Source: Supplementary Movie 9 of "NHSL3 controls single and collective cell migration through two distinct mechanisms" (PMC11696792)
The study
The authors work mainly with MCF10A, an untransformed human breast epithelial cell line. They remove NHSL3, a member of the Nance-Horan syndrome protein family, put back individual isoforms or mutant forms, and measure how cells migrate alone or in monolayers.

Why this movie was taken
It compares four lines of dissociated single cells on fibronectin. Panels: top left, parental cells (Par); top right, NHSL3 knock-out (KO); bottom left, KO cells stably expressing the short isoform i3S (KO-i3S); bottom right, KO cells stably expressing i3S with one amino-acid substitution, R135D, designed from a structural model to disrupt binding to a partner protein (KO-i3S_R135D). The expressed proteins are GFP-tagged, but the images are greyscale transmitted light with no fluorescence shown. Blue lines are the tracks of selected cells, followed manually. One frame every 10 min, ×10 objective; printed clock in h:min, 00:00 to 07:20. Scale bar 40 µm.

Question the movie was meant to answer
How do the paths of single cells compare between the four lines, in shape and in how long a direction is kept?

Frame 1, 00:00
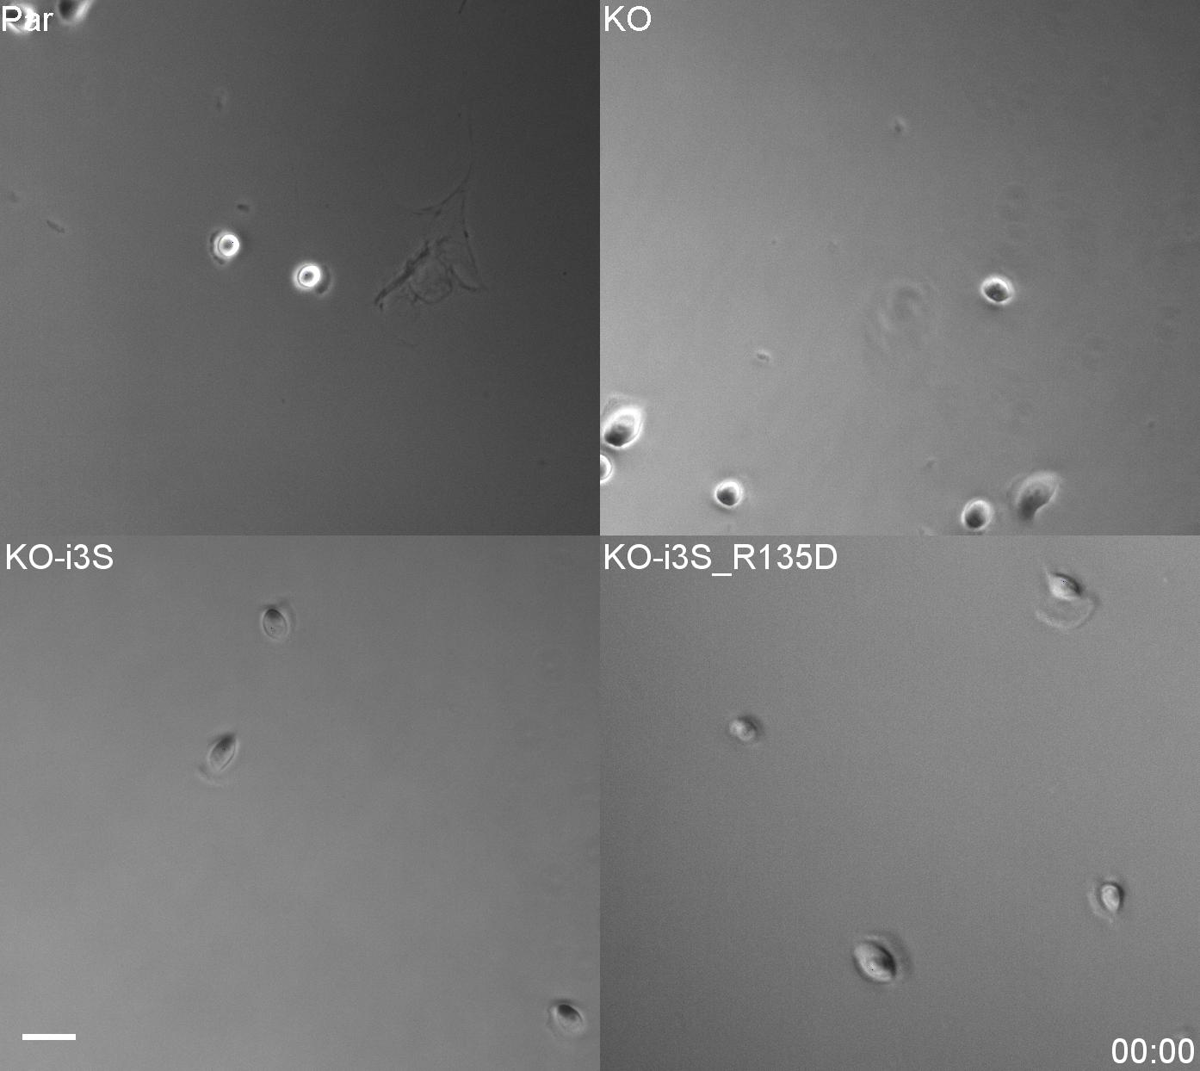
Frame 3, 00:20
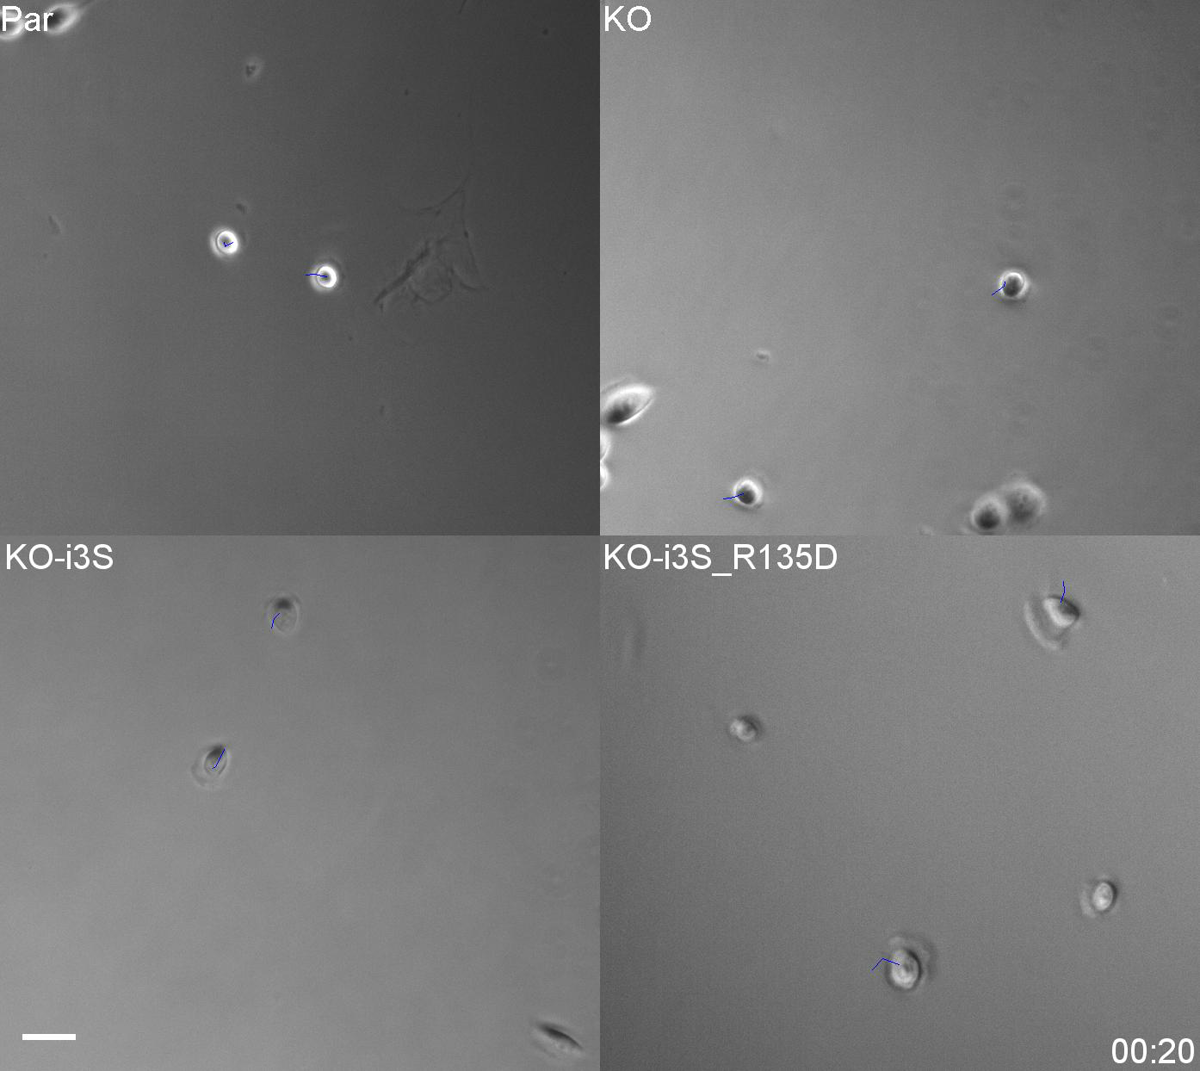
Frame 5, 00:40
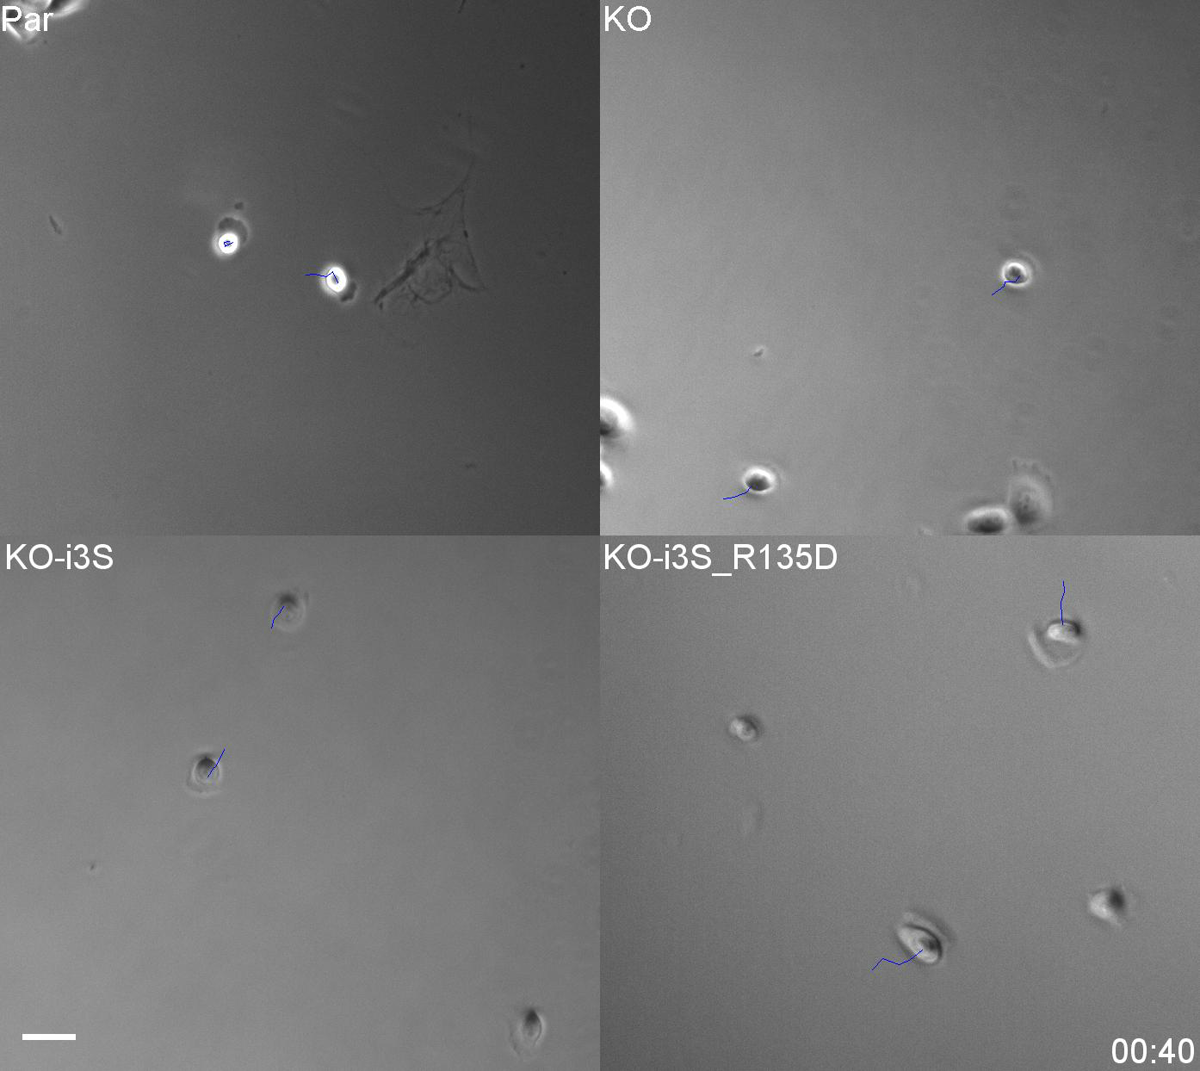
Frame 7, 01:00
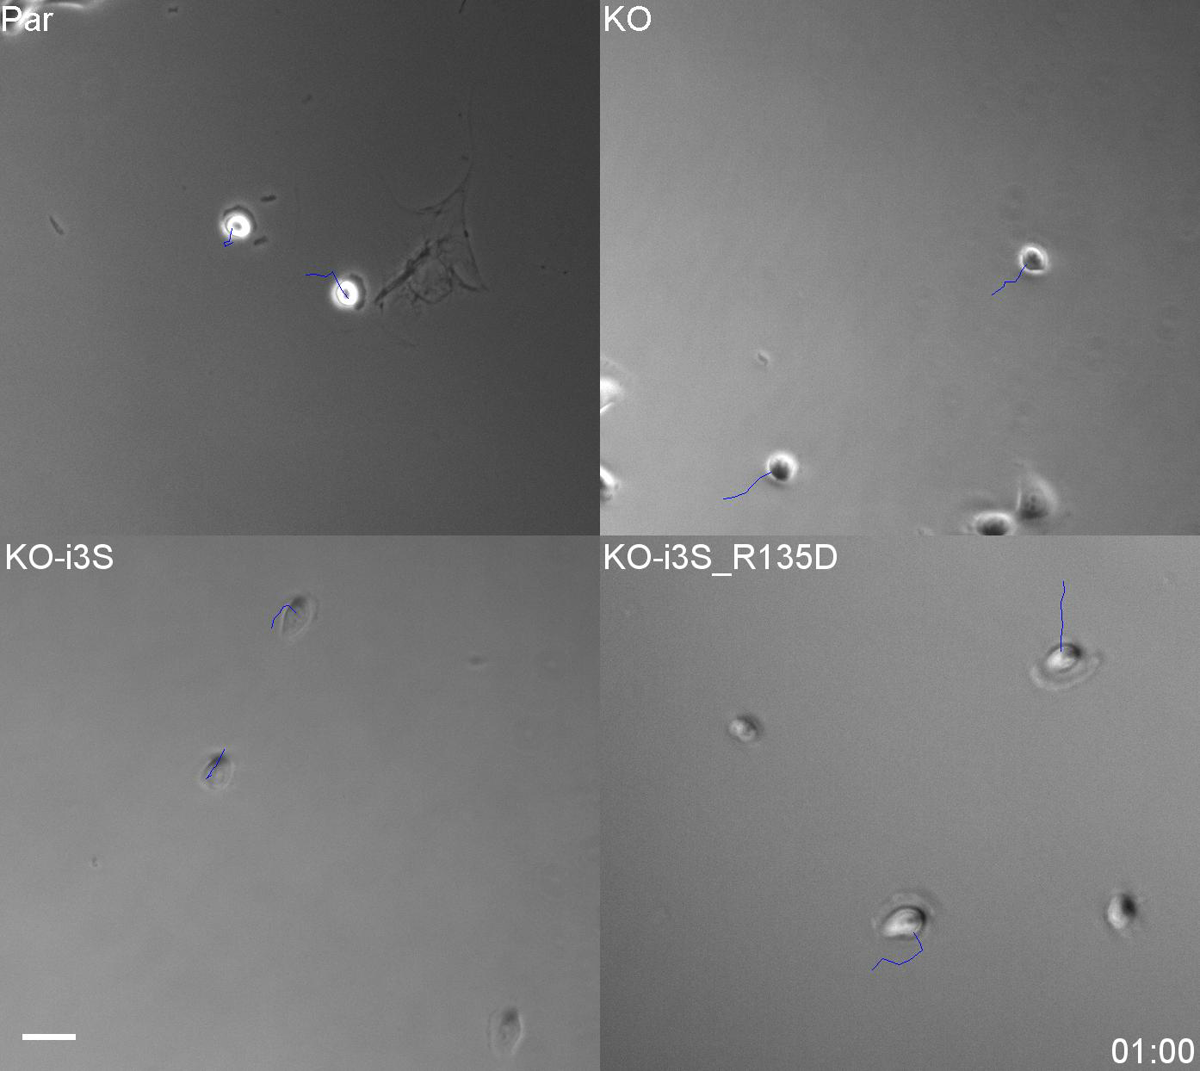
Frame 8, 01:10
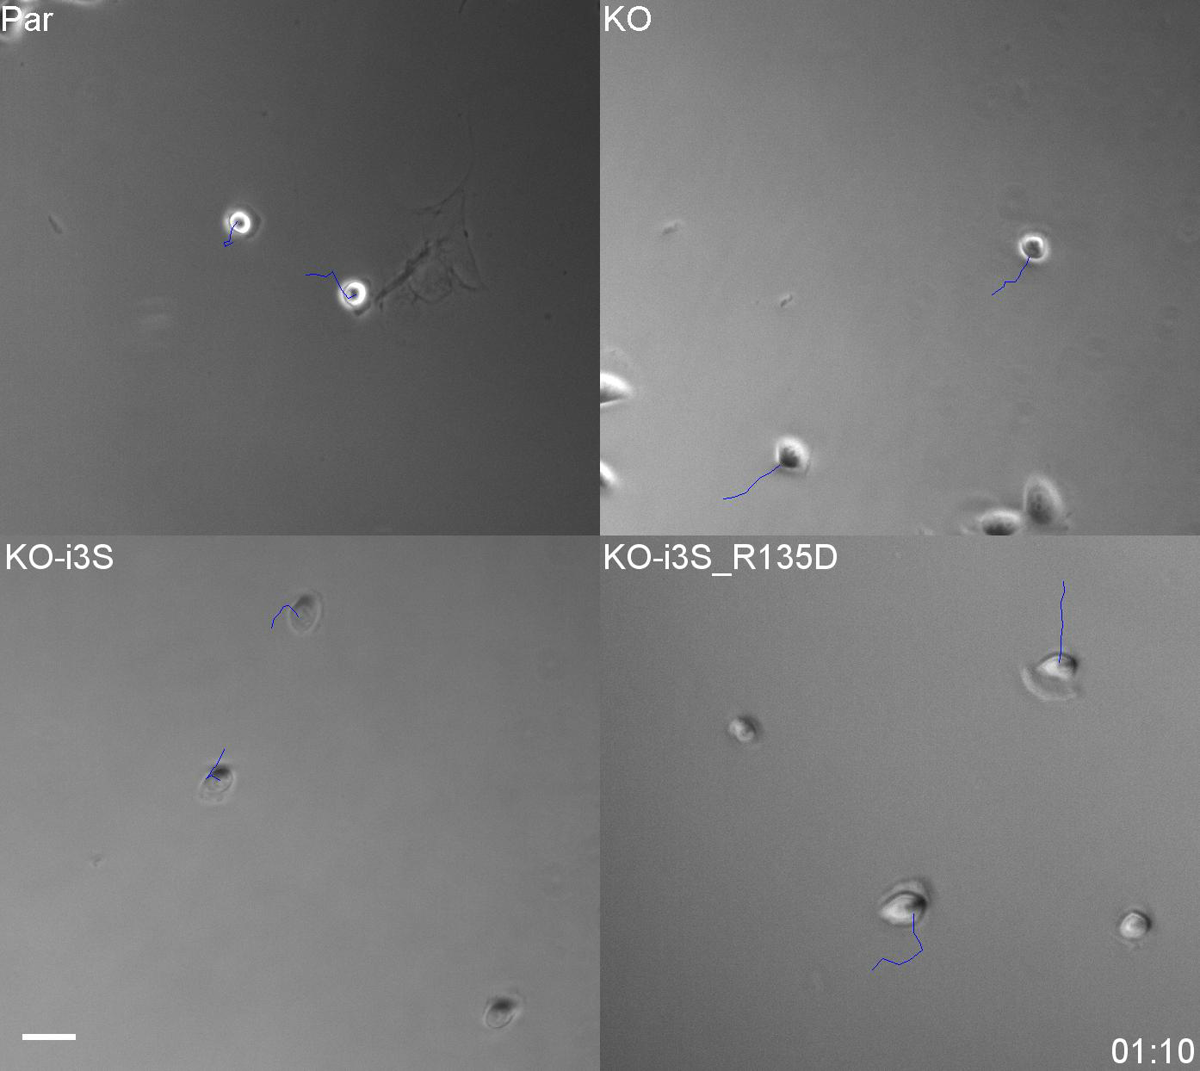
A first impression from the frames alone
An untracked i3S cell walks two smooth same-handed circuits instead of a kinked path. The frames show this cell moving left until about 01:00, up until about 02:10, right until about 03:10, down by about 03:30, then left again. It repeats the cycle: left to about 04:50, up to 05:50, right to 06:20, then down and left to 07:20. Both circuits are clockwise as displayed. The first is roughly 45-55 µm across and takes about 3.5 h; the second is smaller and faster. No cell or visible obstacle sits in the middle. The notes describe i3S cells as kinked and unstable, but this cell steers smoothly with a steady turning bias. Inference: with i3S present, low net displacement can come from a front that keeps migrating around the edge in one direction, not only from random loss of the front. A mean-cosine persistence score would merge these two modes.

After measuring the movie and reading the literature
Some breast cells keep circling one way
One untracked breast cell carrying the short NHSL3 protein really does walk about two same-handed circuits, but only 3 of 35 measured cells did this clearly, one of them an unmodified cell, so circling looks like an occasional habit of these cells and not a sign of the short protein.

What fails or could not be run comes first. The 60 source-data tracks per line, needed to link circling to i3S, were not available. A body-axis test for a front travelling round the cell did not support it: total axis rotation was -153° to -334°, noisy, instead of about -720°. After correction for all 35 tracks, the index cell alone is not significant (about 0.16).

The observation itself holds for this one cell. Two trackers give two clockwise loops and about -730° of heading change in 7 h 20 min, on a path of about 450 µm with net displacement near 106 µm. The first loop is about 45-50 by 65-70 µm and mostly smooth. The second is about 40 µm, takes similar time, and has a pause and counter-turns. Debris lies outside the loop. Random turn signs match its winding in 0.5-1% of cases, an achiral persistent walk in 0.3-2%.

Do other cells do it? Three of 35 tracks have p below 0.01: this one, a parental cell in the same movie (-817°, p=0.002), and a KO-i3S cell in Movie 6 (-647°, p=0.008). By line that is 2 of 5 KO-i3S, 1 of 6 parental and 0 of 14 KO, R135D or i3S-depleted tracks. The 3 of 15 low-persistence tracks against 0 of 14 is not significant. The parental cell loops beside a branched structure and the Movie 6 cell ends near a small object, so obstacles may have helped turn them. In the parental cell the dark crescent at the edge is seen to move around the margin.

Circling therefore does not need added i3S. The paper's own plots draw loops in Par and KO-i3L, the latter a line that does not rescue persistence; the plot for this experiment, Supplementary Fig. 7a, is too crowded to count.

The first reader's inference is supported in one part: in this cell, low net displacement goes with same-handed turning, as the heading cosine falls from 0.64 to below zero by 50 min. The cause is untested. A mean-cosine score ignores turn sign by construction. All five tracks beyond 450° are clockwise, but only 12 of 35 overall, so a general handedness is not supported.

Circling lamellipodial cells are known, and modelled for keratocytes; MCF10A walks are known to be more complex than one persistent walk. What is left is a modest new example in a few cells.

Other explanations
1. Chance tail of an achiral persistent random walk, picked by eye (about 33%). FOR: the index cell is not significant after correction for 35 tracks (about 0.16); 32 of 35 tracks do not reach p below 0.01. AGAINST: 3 of 35 do, where about 0.35 is expected; the two not preselected have p=0.002 and 0.008.
2. i3S specifically causes a circling mode (about 4%). FOR: 2 of 5 KO-i3S tracks circle, 0 of 14 KO/R135D/i3S-depleted tracks do. AGAINST: one of 6 parental tracks winds most of all, and loops are drawn for KO-i3L, which does not rescue persistence.
3. Fixed left-right chirality of MCF10A (about 3%). FOR: 5 of 5 tracks beyond 450° are clockwise as displayed. AGAINST: only 12 of 35 tracks are clockwise overall; mean z -0.30 and +0.23 in the two groups. Image mirroring is unknown.
4. Tracking, drift or obstacle artefact for the index cell (about 2%). AGAINST: two trackers agree; neighbours do not circle with it; debris is outside the path. For the two repeats, obstacles are a live possibility.

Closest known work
Nearest opened: PMC5705165, a free-boundary model in which lamellipodial cells move straight or in circles with radius near cell size, and which notes that keratocytes often switch to circular paths. Same: same-handed circling without external cue, loop size near cell size. Differs: keratocyte model, steady rotation. What is left as new is only an MCF10A example, in 3 of 35 tracks. 
PMC2835765 (opened): MCF-10A cells alternate directional and re-orientation phases. Same cell type, path not one simple persistent walk. Differs: in the passages read, turn angles are drawn at random, with no signed memory or loops. 
PMC8963884 (opened): direction autocorrelation and protrusion coordination in RPE1 cells; same metric, no handed turning in the passages read. 
PMC6705860 (abstract only): actin waves with runs and turns in microglia. PMC8478917 (abstract only): NHSL1 inhibits lamellipodial stability. PMC6527183, PMC10942803 (abstracts only): cell chirality on ring micropatterns, not free single cells.

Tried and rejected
First attempt failed on an import. Endpoints taken from the drawn lines zigzagged (many 10-min cosines near or below zero in the main movie and Movie 7), so the tracked-cell values in a check were replaced by image centroids seeded on those lines; si_long b0 went from +751° to +63°, so noisy tracks are method-sensitive. The three strongest cases kept their sign and size (-831 to -817°, -604 to -647°; the index cell was tracked separately). The index cell uses the body spot and the others a texture centroid, so they are not fully like for like. Only one untracked cell was measured; other untracked cells were not. Body-axis rotation: median axis-heading angle 59°, unwrapped totals -334° or -153°, not the roughly -720° that full rotation would give, and noisy; this test does not support the rotating-front idea. A common clockwise bias was tested and not found. Scales for Movies 2, 6 and 7 are approximate, read from scale bars.

